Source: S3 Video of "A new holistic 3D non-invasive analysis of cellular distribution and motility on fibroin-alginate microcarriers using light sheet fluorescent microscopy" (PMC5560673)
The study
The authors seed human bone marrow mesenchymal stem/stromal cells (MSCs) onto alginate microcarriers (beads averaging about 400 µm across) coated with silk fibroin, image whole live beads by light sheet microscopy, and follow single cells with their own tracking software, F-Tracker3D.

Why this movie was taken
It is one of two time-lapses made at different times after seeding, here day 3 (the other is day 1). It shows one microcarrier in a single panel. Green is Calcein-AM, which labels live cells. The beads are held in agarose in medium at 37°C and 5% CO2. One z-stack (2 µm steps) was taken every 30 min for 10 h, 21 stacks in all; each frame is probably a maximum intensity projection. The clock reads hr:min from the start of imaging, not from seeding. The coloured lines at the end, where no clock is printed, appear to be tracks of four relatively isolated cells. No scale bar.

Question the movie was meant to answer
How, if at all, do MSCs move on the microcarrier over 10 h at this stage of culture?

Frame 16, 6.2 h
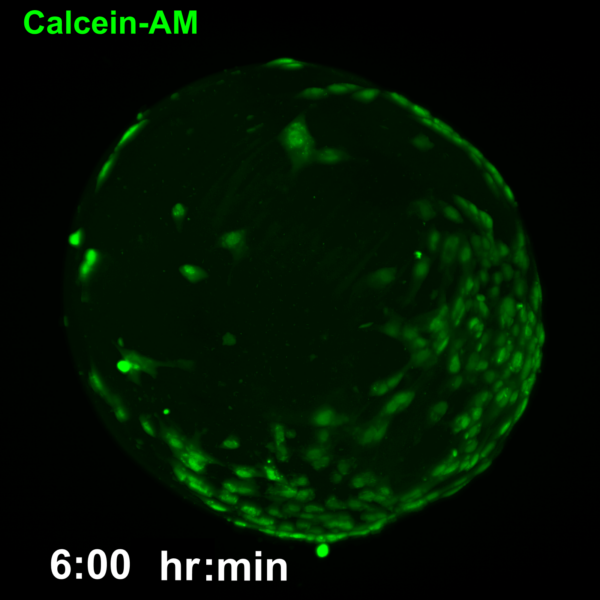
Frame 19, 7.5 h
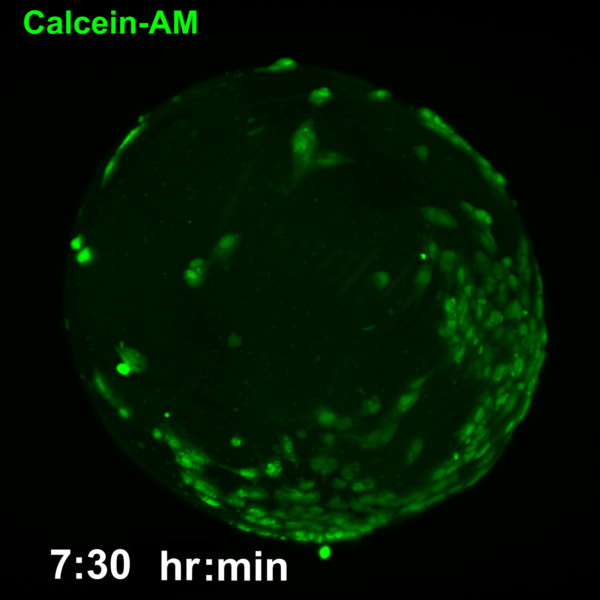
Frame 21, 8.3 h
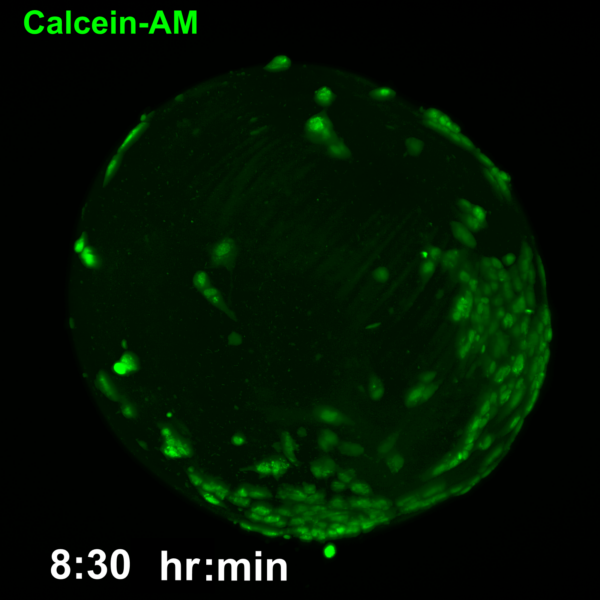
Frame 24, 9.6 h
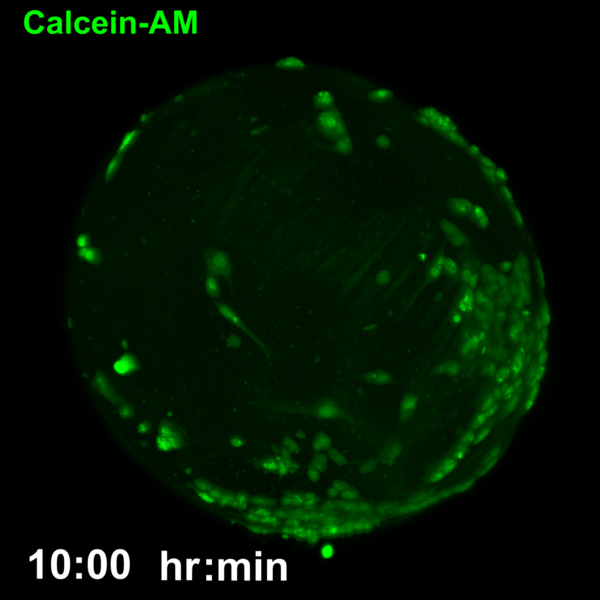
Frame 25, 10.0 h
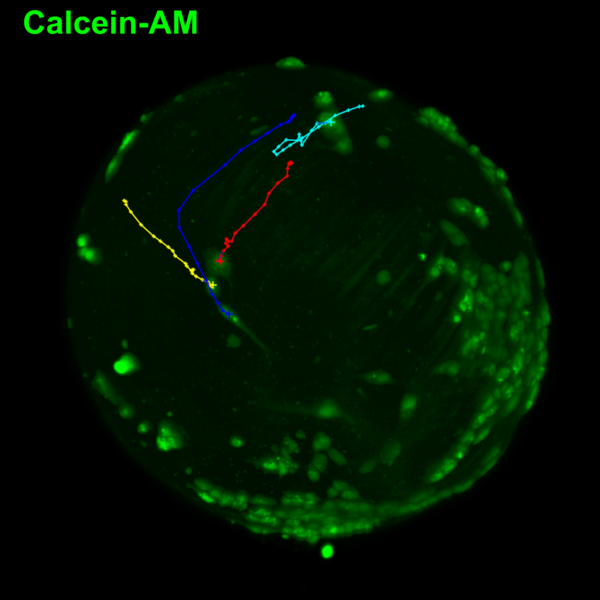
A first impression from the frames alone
Compaction appears within a few hours in groups that do not touch, including a lone cell, so shared cell-cell tension cannot be the whole cause. Seen: the left-flank pair is rounded by about 5:30, a lone cell inside the lower bare area by 6:30, the upper-rim chain by about 7:00, the wedge of the dense band withdraws by 7:30, and the lower-flank cells clump by 8:30. A flat spindle at the upper-left rim stays elongated, and cell 2 rounds and then elongates again. Inference: groups without visible contact share the change, so a common cue (medium, pH, light dose, secreted factor) or a cell-autonomous loss of adhesion fits better than tension passed through junctions alone. Reversibility in cell 2 argues against simple death. The earlier notes leaned on neighbour tension.

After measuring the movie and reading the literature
Stem cells on a bead gradually pull in
Over ten hours of imaging, stem cells on one silk-coated bead gradually lost some of their spread area, including 3 of 7 followed cells with no visible neighbours, but others stayed spread and nothing in the movies shows what caused it.

The claim of a shared onset fails, and its cause cannot be tested here: regional half-times range from 4.5 to 6 h, a delayed-onset model hardly beats a straight line in 3 of 4 regions, and there is no unlit bead or added drug. What survives is narrower.

On this one day-3 bead, stem cells begin spread with long processes and end shorter, rounder or clumped around larger bare areas. Covered area holds until 3:30 and is about 23% lower at 10:00, in 4 of 4 measured regions, from -23% to -51%. The figure depends on threshold: at the brightest it is only -4%. So the loss is mostly of thin, dim parts, and rising haze may exaggerate it. Focus and drift do not explain it: a static speck brightens and the bead edge hardly moves.

Visible neighbours are not required in 3 of 7 separated cells. The clearest, on the lower flank, lost 28% of its area (14% on a relative threshold) before reaching a bright round body, against which it later collapsed. Two small cells also shrank, though both had fluctuated. Cell 4 rounded with little area loss. Cell 1 and the flat upper-left spindle did not compact. Cell 2 re-extended, but after touching cell 4. Tension between visible neighbours is thus unlikely to be the whole cause; unseen links or pulling through the coating remain possible.

The day-1 movie is a mixed control. Under the same stated protocol its cells spread for 5.5 h, which argues against imaging or medium promptly rounding all cells. Covered area then fell 21%, with one followed cell halving and one elongated cell unchanged. One bead at each age cannot separate light, medium, mounting, age and crowding.

My reading, at about even odds, is single-cell weakening of adhesion against contractility, with neighbour pulling added where cells are crowded. This mechanism is inferred.

The paper plots motion only. It calls day-3 cells elongated and polarised and reports no photo-damage; Figs 2-5 show no measure of spreading over time. Loss of spread area in single illuminated fibroblasts is published, and clusters on these carriers at seeding are known. What is left as new is a slow, uneven instance on a curved carrier, useful mainly as a caution for the later part of the tracks. The deciding test is a day-3 bead mounted for 10 h and imaged only at the start and end.

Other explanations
1. Tension through cell-cell contacts is the main driver (about 0.25). For: strongest losses are in the clump and rim, and A collapses fastest once on the round body. Against: A shrank 14-28%, depending on threshold, before contact; E and F had no visible contact while compacting. Very thin links, or pulling through the bead coating, are not excluded.
2. Ordinary unsynchronised shape cycles of motile cells (about 0.2 as the full account). For: 3 compact, 1 rounds, 2 do not; E and F fluctuate; onsets are spread over hours. Against: net loss in 4 of 4 regions; E stays round for 3.5 h, too long for division rounding.
3. Imaging artefact (about 0.05 as the full account, larger as a contributor). For: loss falls to -4% at the brightest threshold, haze rises, areas are 2D projections. Against: processes visibly retract, static specks brighten, bead edge is stable.
4. Cell death: may explain some granular or bright round cells but not the whole, since Calcein is retained and cell 2 re-elongates. Untested here, no dead-cell dye.

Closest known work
Nearest, PMC4686977 (opened): illuminated fibroblasts on soft gels lose contractile force, then within 30 min lose spread area and often detach. Same: single adherent cells lose spreading with no neighbours needed. Differs: intense widefield light, irreversible, flat gel, with an unlit control. Left as new: only a slow, uneven version in MSCs on a curved silk-alginate carrier, cause untested.
PMC8718804 (opened): blue light alters PC3 motility, up or down. Same: imaging can change behaviour. Differs: no rounding in the passages read.
PMC6321597 (opened): cell clusters and uneven seeding on silk-coated alginate beads. Same: carrier and clustering. Differs: clusters at seeding, fixed time points.
PMC5618478 (opened): adhesion and growth on the same type of carrier. Differs: no compaction over time in the passages read.
PMC7787963 (abstract only): fibroblasts aggregating on low-attachment dishes by time-lapse; differs in starting from suspension.
PMC7238575 (abstract only): MSC adhesion under serum deprivation; no bead.

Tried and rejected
Whole-field brightness and area were dominated by the clock text. A thin-process fraction showed no net fall and counts against the reading. Automatic tracking of B, C and D fails after they touch at 7:00-7:30, and backward links that jumped to the dense band were discarded. Left-flank counts also fall but include cells leaving the box on the rim, so they were not used; the rounding of the left-flank pair is by eye only. A sharp common start was tested and not found. A search on tissue dewetting returned mostly non-biological films.

